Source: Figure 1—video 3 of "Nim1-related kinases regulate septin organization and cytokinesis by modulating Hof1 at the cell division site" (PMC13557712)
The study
The authors use live imaging of budding yeast (Saccharomyces cerevisiae) to ask what four septin-associated kinases, Elm1, Gin4, Hsl1 and Kcc4, do in septin organization and cytokinesis.

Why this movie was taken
It is part of a side-by-side comparison of strains each lacking one kinase. Five panels, labelled left to right: wildtype, Δelm1, Δgin4, Δhsl1, Δkcc4. Green is Inn1-mNG (mNeonGreen), a cytokinesis protein used here as a marker of the actomyosin ring at the bud neck, the site between mother and bud. Magenta is mRuby2-Tub1 (tubulin), which shows the spindle and is used to follow the cell cycle. The matching figure was taken by widefield microscopy (100x objective, three z-slices 1 µm apart, deconvolved, maximum projection) at 2-min intervals; the interval is not restated for the movie. The printed clock runs from 0 to 20 min. Scale bar 5 µm.

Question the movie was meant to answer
How does Inn1 behave at the bud neck over time in wild-type cells, and is its timing or pattern the same or different in each deletion strain?

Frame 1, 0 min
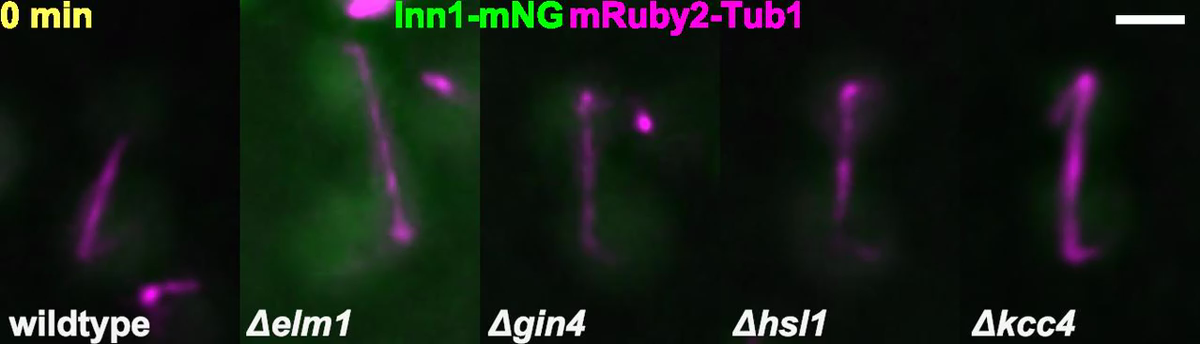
Each panel follows a budding yeast cell preparing to divide at the bud neck. Septins there form a scaffold that supports the actomyosin ring. From other work, spindle elongation carries one chromosome set into the bud; mitotic exit then lowers Cdk1 activity, the septin hourglass splits into two rings, and Inn1 joins Hof1, Cyk3 and Iqg1 at the ring (PMC8888506). Inn1 helps activate the chitin synthase Chs2, so ring constriction and primary septum growth proceed together. Elm1, Gin4, Hsl1 and Kcc4 associate with septins, and Elm1 can phosphorylate Gin4 and Hsl1 (PMC8656427). The deletions ask whether losing one kinase changes when Inn1 arrives, how it is arranged, or how it constricts and leaves.

All five cells are in anaphase, before spindle breakdown: Tub1 marks a continuous spindle roughly 9–14 µm long, shortest in wild type and longest in Δelm1, where elongated cells probably allow a longer spindle. In Δkcc4, short microtubules angle away from both spindle ends, probably astral microtubules reaching toward the cortex. Inn1 is still only a diffuse, cytoplasmic haze with no band across any spindle, so recruitment has not visibly begun. The stronger haze in Δelm1 may reflect display scaling rather than more protein.

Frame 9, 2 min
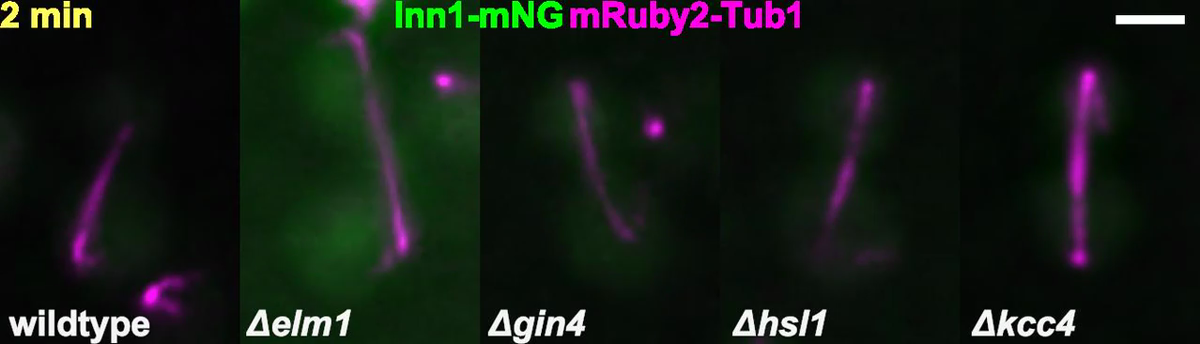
All five cells are still in anaphase. Each spindle stays continuous, and no Inn1 band has appeared at any neck, so neither spindle breakdown nor visible recruitment separates the strains yet. That fits a neck not yet licensed for Inn1, probably because Cdk1 activity has not fallen far enough.

The spindles are still being pushed and pulled. The wild-type spindle lengthens from roughly 9 to 10 µm and the Δelm1 spindle from about 14 to 15–16 µm, as expected when motors slide interpolar microtubules apart and their plus ends grow. Brighter Tub1 in the middle of the Δkcc4 and Δhsl1 spindles probably marks the overlapping midzone. The Δgin4 spindle bows as one pole shifts sideways by 2–3 µm, and the Δhsl1 spindle tilts. In Δkcc4, the microtubule angled from one pole now lies on the opposite side, supporting its identity as astral. Cortical dynein pulling on such microtubules could explain these swings, as could elongation against the cell ends.

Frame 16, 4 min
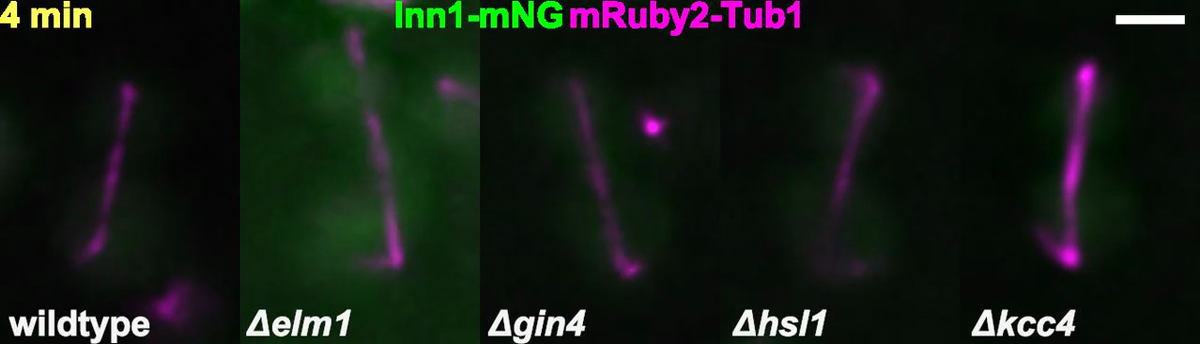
All five cells are still in anaphase B, with continuous spindles and no Inn1 band at any neck. Inn1 remains diffuse in the cytoplasm, so none of the deletions has caused visibly premature recruitment. A delay cannot be judged until the wild-type cell loads Inn1.

The wild-type spindle lengthens from about 10 to 11–12 µm and becomes thinner and dimmer. That is expected as its microtubules slide apart and fewer span the middle, although a focus change may contribute because the neighbouring cell's Tub1 also blurs. The Δgin4 spindle straightens, and its pole-to-pole distance grows from about 12 to 14 µm, partly by unbending. The Δelm1 and Δhsl1 spindles gain about 1 µm, while Δkcc4 hardly lengthens and may be near its limit.

In Δkcc4, the angled microtubules now extend from the opposite pole, and short ones also angle from a pole in Δelm1. These are probably dynamic astral microtubules probing the cortex.

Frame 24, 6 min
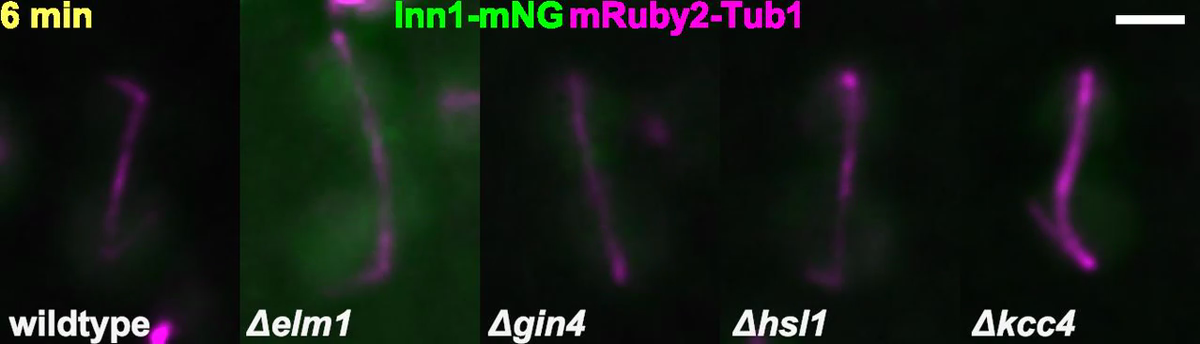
Inn1 recruitment begins in two mutants while all five spindles are still continuous. A faint Inn1 patch rises above the cytoplasmic haze at the Δelm1 neck, just beside the spindle, and another at the Δgin4 neck, where neither was detectable at 4 min. Mitotic exit has probably advanced far enough there for the first Inn1 to bind its neck partners before the spindle comes apart. Wild type, Δhsl1 and Δkcc4 show no such patch. The two mutants may simply have begun further into anaphase, so this alone does not show premature loading.

Growth and cortical forces are also reshaping the spindles. The Δkcc4 spindle bends sharply as one pole moves about 1.5 µm sideways; its path lengthens only slightly while its pole-to-pole distance barely changes, so it may be buckling against the cell end. The shifted pole moves away from its extended astral microtubule, so that microtubule may be pushing, or unseen ones pulling. The Δelm1 spindle also bows, while the Δhsl1 spindle swings as one pole moves sideways.

The wild-type spindle holds at about 11–12 µm. Microtubules angling from both its poles are probably astral, so this feature is not specific to the mutants.

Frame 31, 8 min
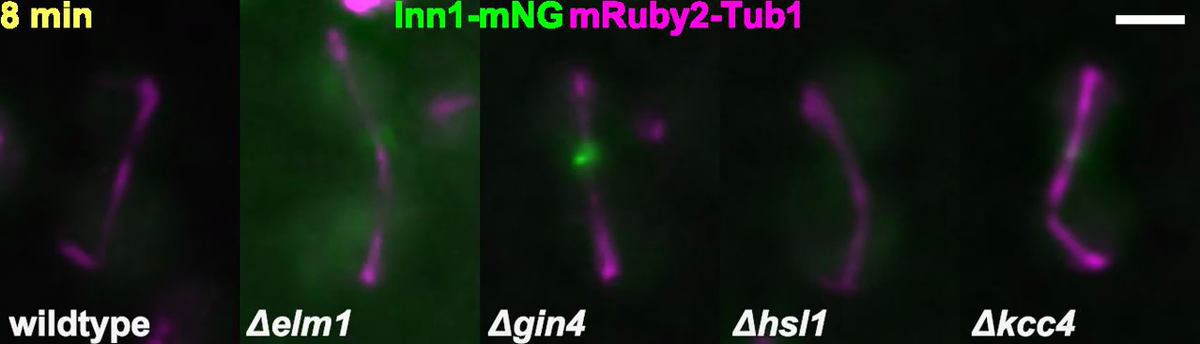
Inn1 accumulates strongly at the Δgin4 neck, the first bright loading in any strain, and that spindle is breaking down. The faint signal of 6 min becomes a compact Inn1 patch about 5.5 µm from one pole within one 2-min step, while Tub1 thins or is lost beside it and remains stronger in two pole-attached halves. Mitotic exit probably drives both: falling Cdk1 activity lets Inn1 bind its neck partners and the midzone disassemble. Inn1 is brighter on one side of the patch, suggesting uneven loading, although ring tilt could also explain it.

In Δelm1, Inn1 strengthens only modestly and now flanks the spindle on both sides, as a ring around it would. Δkcc4 begins loading, with a small Inn1 patch on its spindle. Both spindles remain continuous, so Inn1 arrival precedes visible spindle breakage in them, as it did in Δgin4. Wild type and Δhsl1 have no band; the wild-type spindle still elongates, to about 13 µm.

The Δhsl1 spindle now bows as one pole swings 2–3 µm sideways. The Δkcc4 bend sharpens: its path gains about 1 µm while its poles stay equally far apart, as expected if a spindle that is still elongating buckles between the cell ends, though cortical pulling could contribute.

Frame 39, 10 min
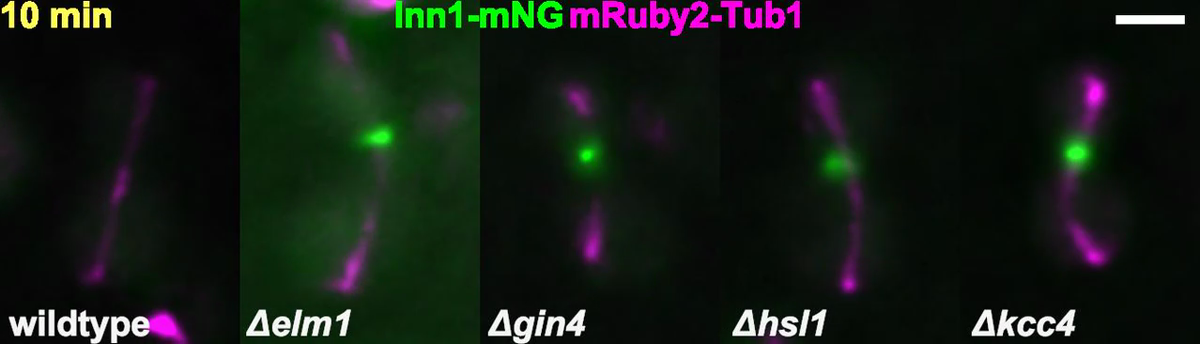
Inn1 loading becomes strong in three more mutants, while Δgin4 moves on, probably into constriction. In Δelm1 and Δkcc4, bright, compact Inn1 builds on the early patches. Tub1 fades beside both necks, most clearly in Δkcc4, whose sharp bend relaxes and whose poles draw about 1 µm closer, as compression is probably released. Δhsl1 loads a weaker, broader Inn1 patch about 2 µm across, partly to one side of a still-continuous spindle. This is another strain in which recruitment does not wait for visible spindle breakage; the offset may mean the spindle passes along one side of the ring.

In Δgin4, Inn1 narrows to a dot about 1 µm across and the half-spindles shorten, the longer one from roughly 6.5 to 4 µm, as expected for depolymerization after midzone loss. A narrowing ring would explain the dot, though ring tilt or a change in Inn1 distribution could contribute; overall Inn1 does not fall.

Wild type still has an intact, straighter spindle, now about 14 µm long, and no Inn1 band, so its anaphase elongation has continued well after the mutants loaded. With unmatched anaphase starts, its being last does not establish early loading in the mutants.

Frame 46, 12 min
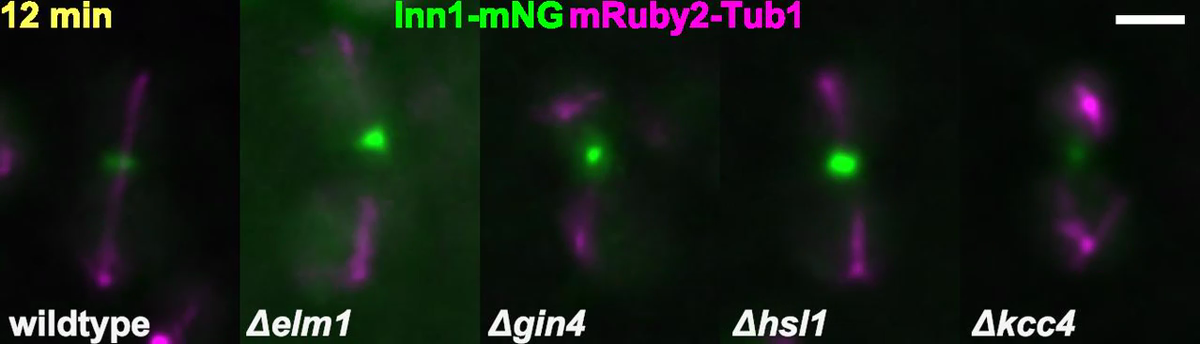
Wild type now begins loading Inn1: a thin, faint band, a little over 2 µm wide, lies across both sides of its still-continuous spindle, whose length has hardly changed. Inn1 has thus been seen at the neck before visible spindle breakage in all five cells, wild type included. This also gives the first wild-type reference for ring shape and later persistence.

In Δhsl1, Inn1 brightens strongly and now fills the neck more evenly, still about 2 µm wide, while the spindle separates into two halves. That fits continued recruitment; the ring has not visibly narrowed. Δelm1 also loses its spindle middle, but its Inn1 stays concentrated in a lopsided patch, suggesting an uneven or tilted ring. Δgin4 retains its small, bright dot without further narrowing, probably a nearly closed ring.

Δkcc4 loses most of its neck Inn1 within one 2-min step, probably through rapid constriction and disassembly, although no clear narrowing was captured. One half-spindle gives way to microtubules fanning from its pole, probably renewed astral or cytoplasmic arrays after mitotic exit. In Δgin4, the microtubules at one pole also reorient sideways.

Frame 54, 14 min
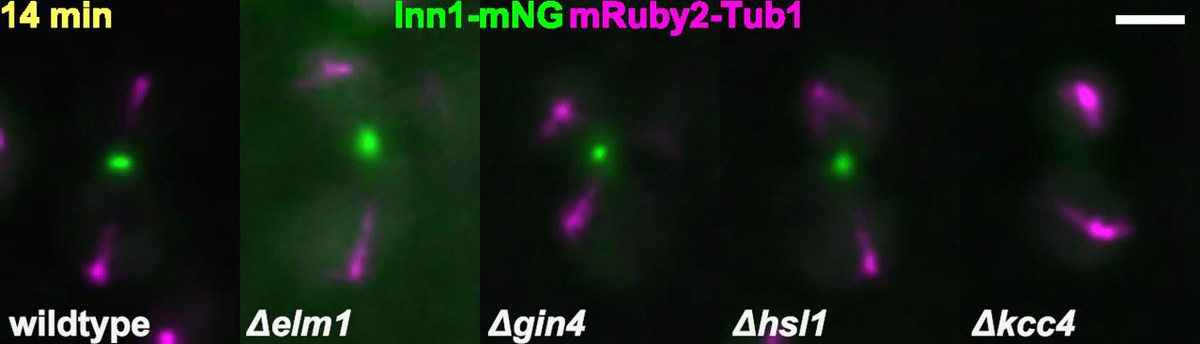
Wild type passes from early loading to a full Inn1 patch as its spindle breaks down: within one 2-min step, neck Inn1 brightens strongly and shortens from about 2.2 to 1.6 µm, while Tub1 disappears from the middle and leaves two pole-attached halves. Recruitment is probably finishing as constriction starts, so loading and spindle disassembly are closely coupled here, as in the mutants.

In Δhsl1, Inn1 shrinks from about 2 to 1.3 µm and dims, as expected if the ring is closing and shedding protein, and this narrowing follows spindle separation. In other work on wild-type yeast, ring constriction likewise follows spindle disassembly (PMC4957831). Δelm1 keeps bright Inn1, but its lopsided patch becomes an oval elongated along the mother–bud axis rather than across the neck; uneven constriction, spreading along the neck or a changing tilt could explain it. Δgin4 still holds its dot, about 8 min after its first faint loading, whereas Δkcc4 has now lost its Inn1. Whether either duration is abnormal awaits wild-type departure.

Microtubules swing sideways at one pole in Δelm1 and Δkcc4 and splay in Δhsl1, probably post-mitotic cytoplasmic arrays replacing half-spindles.

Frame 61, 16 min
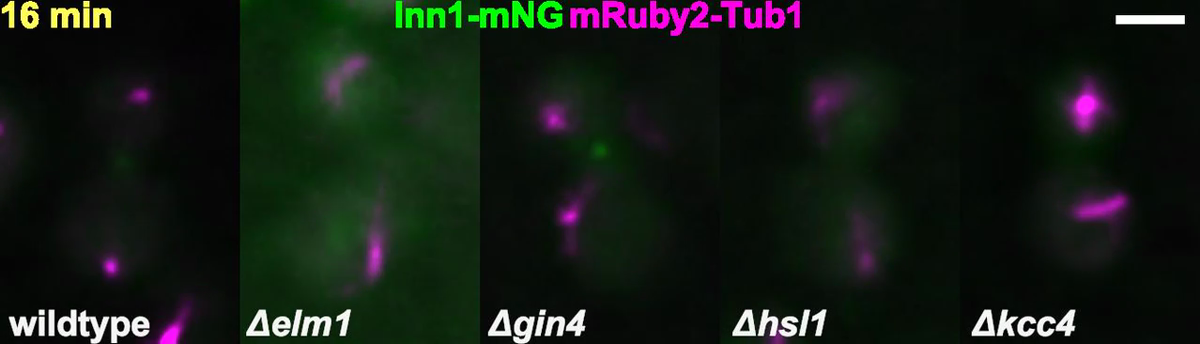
Inn1 now leaves the neck in wild type, giving the reference the comparison lacked. The wild-type ring goes from a bright patch to a bare trace in one 2-min step, so visible Inn1 lasts only about 4 min. Ring closure and disassembly probably release it, though the final narrowing falls between time points. The half-spindles also shrink to dots at the poles, which move toward the neck as midzone pushing ends.

Δhsl1 and Δelm1 lose their Inn1 too, Δelm1 straight from a bright oval without passing through a small dot at the times sampled. Δhsl1 and Δkcc4 residence, roughly 4–6 min, is near wild type. Two mutants stand out. Δelm1 held Inn1 from its faint start at 6 min to at least 14 min, partly because early accumulation was slow. Δgin4 has held it since 6 min and its dot dims in place but persists, about 10 min in all, suggesting slow final closure or clearance. One cell and 2-min sampling cannot establish a defect.

In Δkcc4, microtubules form an aster around one pole and a roughly 4-µm bar in the other cell body, supporting post-mitotic cytoplasmic arrays.

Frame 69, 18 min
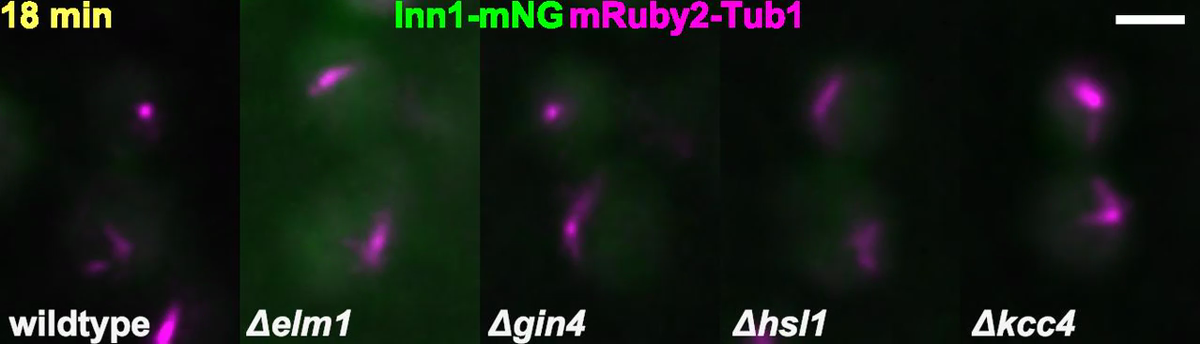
Δgin4 now clears its last neck Inn1, so all five necks are empty and every strain has completed the visible Inn1 cycle of loading, bright accumulation and loss. The Δgin4 dot, still distinct at 16 min, is gone within one step, and the wild-type trace has faded into the cytoplasmic haze. Inn1 therefore stayed at the Δgin4 neck for about 10 min, at least twice as long as the 4 min seen in wild type, but it did leave. Most of that time it was already a dot about 1 µm across, which fits slow final closure or clearance rather than a failure to disassemble, although septum completion is not visible and each strain is represented by one cell.

With the spindles gone, the microtubules are probably rebuilding G1-like cytoplasmic arrays. One wild-type pole, a bare dot at 16 min, now carries splayed microtubules, and both poles have moved about 1–1.5 µm toward the neck. The Δkcc4 bar becomes a V converging on a bright focus, probably the spindle pole body, while its other pole sends a microtubule toward the neck. Similar remodelling across strains suggests mitotic exit proceeds in each mutant.

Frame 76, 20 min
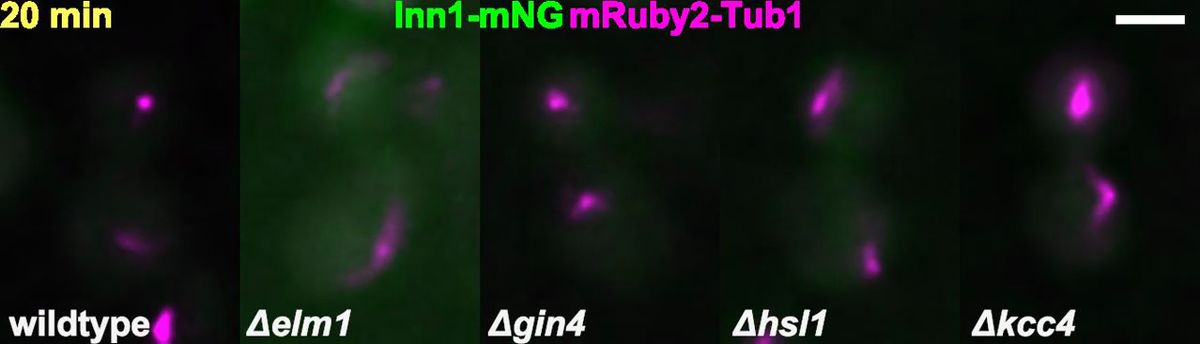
All five necks stay empty of Inn1, with no visible return, so its departure was not just a brief dip. The cells are now reshaping post-mitotic, G1-like microtubule arrays. In Δgin4, microtubules about 5 µm long collapse within one step to a short, bright focus roughly 2 µm closer to the neck, probably through depolymerization and movement of the spindle pole body. Δkcc4 loses the microtubule that ran toward the neck from one pole, while its V opens and keeps one arm pointing neckward. Δelm1 microtubules instead form long arcs, perhaps following the curved cortex. In wild type, the pole in the smaller cell body shifts back about 0.6 µm, so its neckward movement was not sustained.

Across the movie, the first visible Inn1 comes before visible spindle breakdown in every cell, by one or two time points, and then Inn1 leaves. The longer residence in Δgin4 and Δelm1 is the clearest timing difference, and Δelm1's lopsided, then axially elongated patch the clearest pattern difference. With one cell per strain, neither establishes a kinase-specific defect.

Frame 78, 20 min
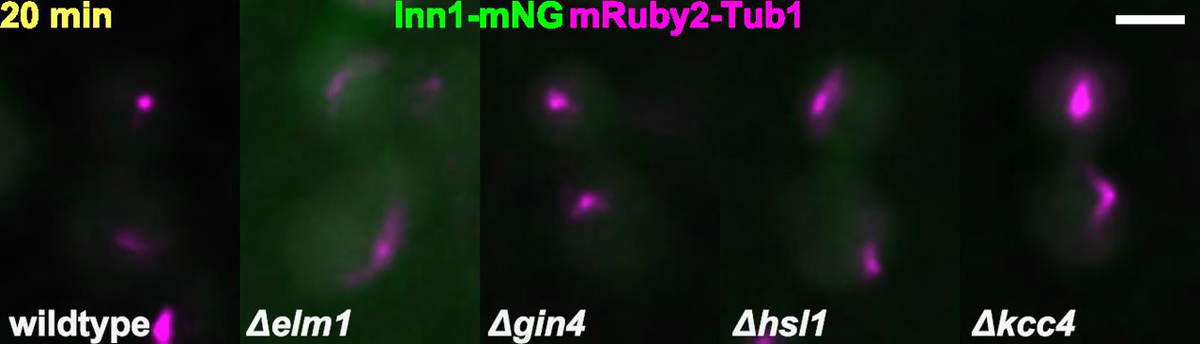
The cells show no further change: the clock still reads 20 min, and every microtubule array and Inn1-free neck matches the previous view, so this is the same time point held on screen rather than evidence that the arrays have become stable. It adds no time to the observed absence of Inn1, which in Δgin4 still rests on the 18 and 20 min time points alone.

The system is therefore left just after mitotic exit, with separate microtubule arrays on either side of each neck and no Inn1 band. All four single mutants can load Inn1 and clear it, so none of these kinases alone appears strictly required for either step, at least in the cells shown. Overlapping functions among the kinases could explain that, but this movie does not test it. Whether the longer Inn1 residence in Δgin4 and Δelm1 is a real difference needs more cells.

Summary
Late in mitosis, budding yeast must separate chromosomes before closing the bud neck. From other work, falling Cdk1 activity lets Inn1 join its neck partners, where it helps couple ring constriction to septum growth.

From 0 to 4 min, all five cells are in anaphase, with long continuous spindles and no Inn1 at the neck; the spindles lengthen, swing or bend. Faint Inn1 appears first in Δelm1 and Δgin4 (6 min), then in Δkcc4 (8 min), Δhsl1 (10 min) and last in wild type (12 min), whose spindle keeps elongating to about 14–15 µm first. Loading is bright in Δgin4 by 8 min and in the other mutants by 10. Spindles break down one or two time points after Inn1 first appears, consistent with shared control by mitotic exit. Inn1 then narrows in wild type, Δgin4 and Δhsl1, probably as rings constrict, and is lost: from Δkcc4 by 14 min, Δelm1 and Δhsl1 by 16, and wild type (a bare trace at 16) and Δgin4 by 18. By 20 min, half-spindles have given way to separate, probably G1-like microtubule arrays.

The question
The movie answers this partly. In wild type, Inn1 forms a thin band across the neck at 12 min, a brighter, shorter patch at 14 and a bare trace at 16, so it stays about 4 min. All four mutants also load Inn1 shortly before spindle breakdown and clear it. Δhsl1 and Δkcc4 residence is near wild type. Δgin4 keeps Inn1 about 10 min (6–16), mostly as a dot about 1 µm across. Δelm1 keeps it about 8 min (6–14): it loads slowly at first, is lopsided at 12 and is elongated along the mother–bud axis at 14. Absolute arrival times cannot be compared because anaphase starts are unmatched. One cell per strain, 2-min sampling, differing background haze and possible ring tilt leave these differences suggestive.

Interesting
1. In all five cells, Inn1 is at the neck while the spindle still runs through it. In other work, the chitin synthase Chs2 also arrives before spindle disassembly, and constriction follows it (PMC4957831). Licensing may therefore come first, leaving time for the spindle to clear before closure. I am fairly sure of the order in these cells. Test: 10–20 s imaging with a midzone marker such as Ase1, and with breakdown delayed.

2. The Δkcc4 spindle bends sharply at 6–8 min, its path lengthening by about 1 µm between fixed poles, and relaxes as it breaks down, suggesting elongation under compression. The bend is clear; its cause and any link to Kcc4 are uncertain. Test: cut the spindle by laser, remove dynein, and compare bending with cell length across many cells.

3. The two sides of the Δkcc4 neck build different arrays at 16 min, an aster and a bar, which could mean that the two spindle pole bodies nucleate microtubules differently. Confidence is low, since array orientation could mislead. Test: 3D imaging with spindle-pole and mother–daughter markers, including wild type.

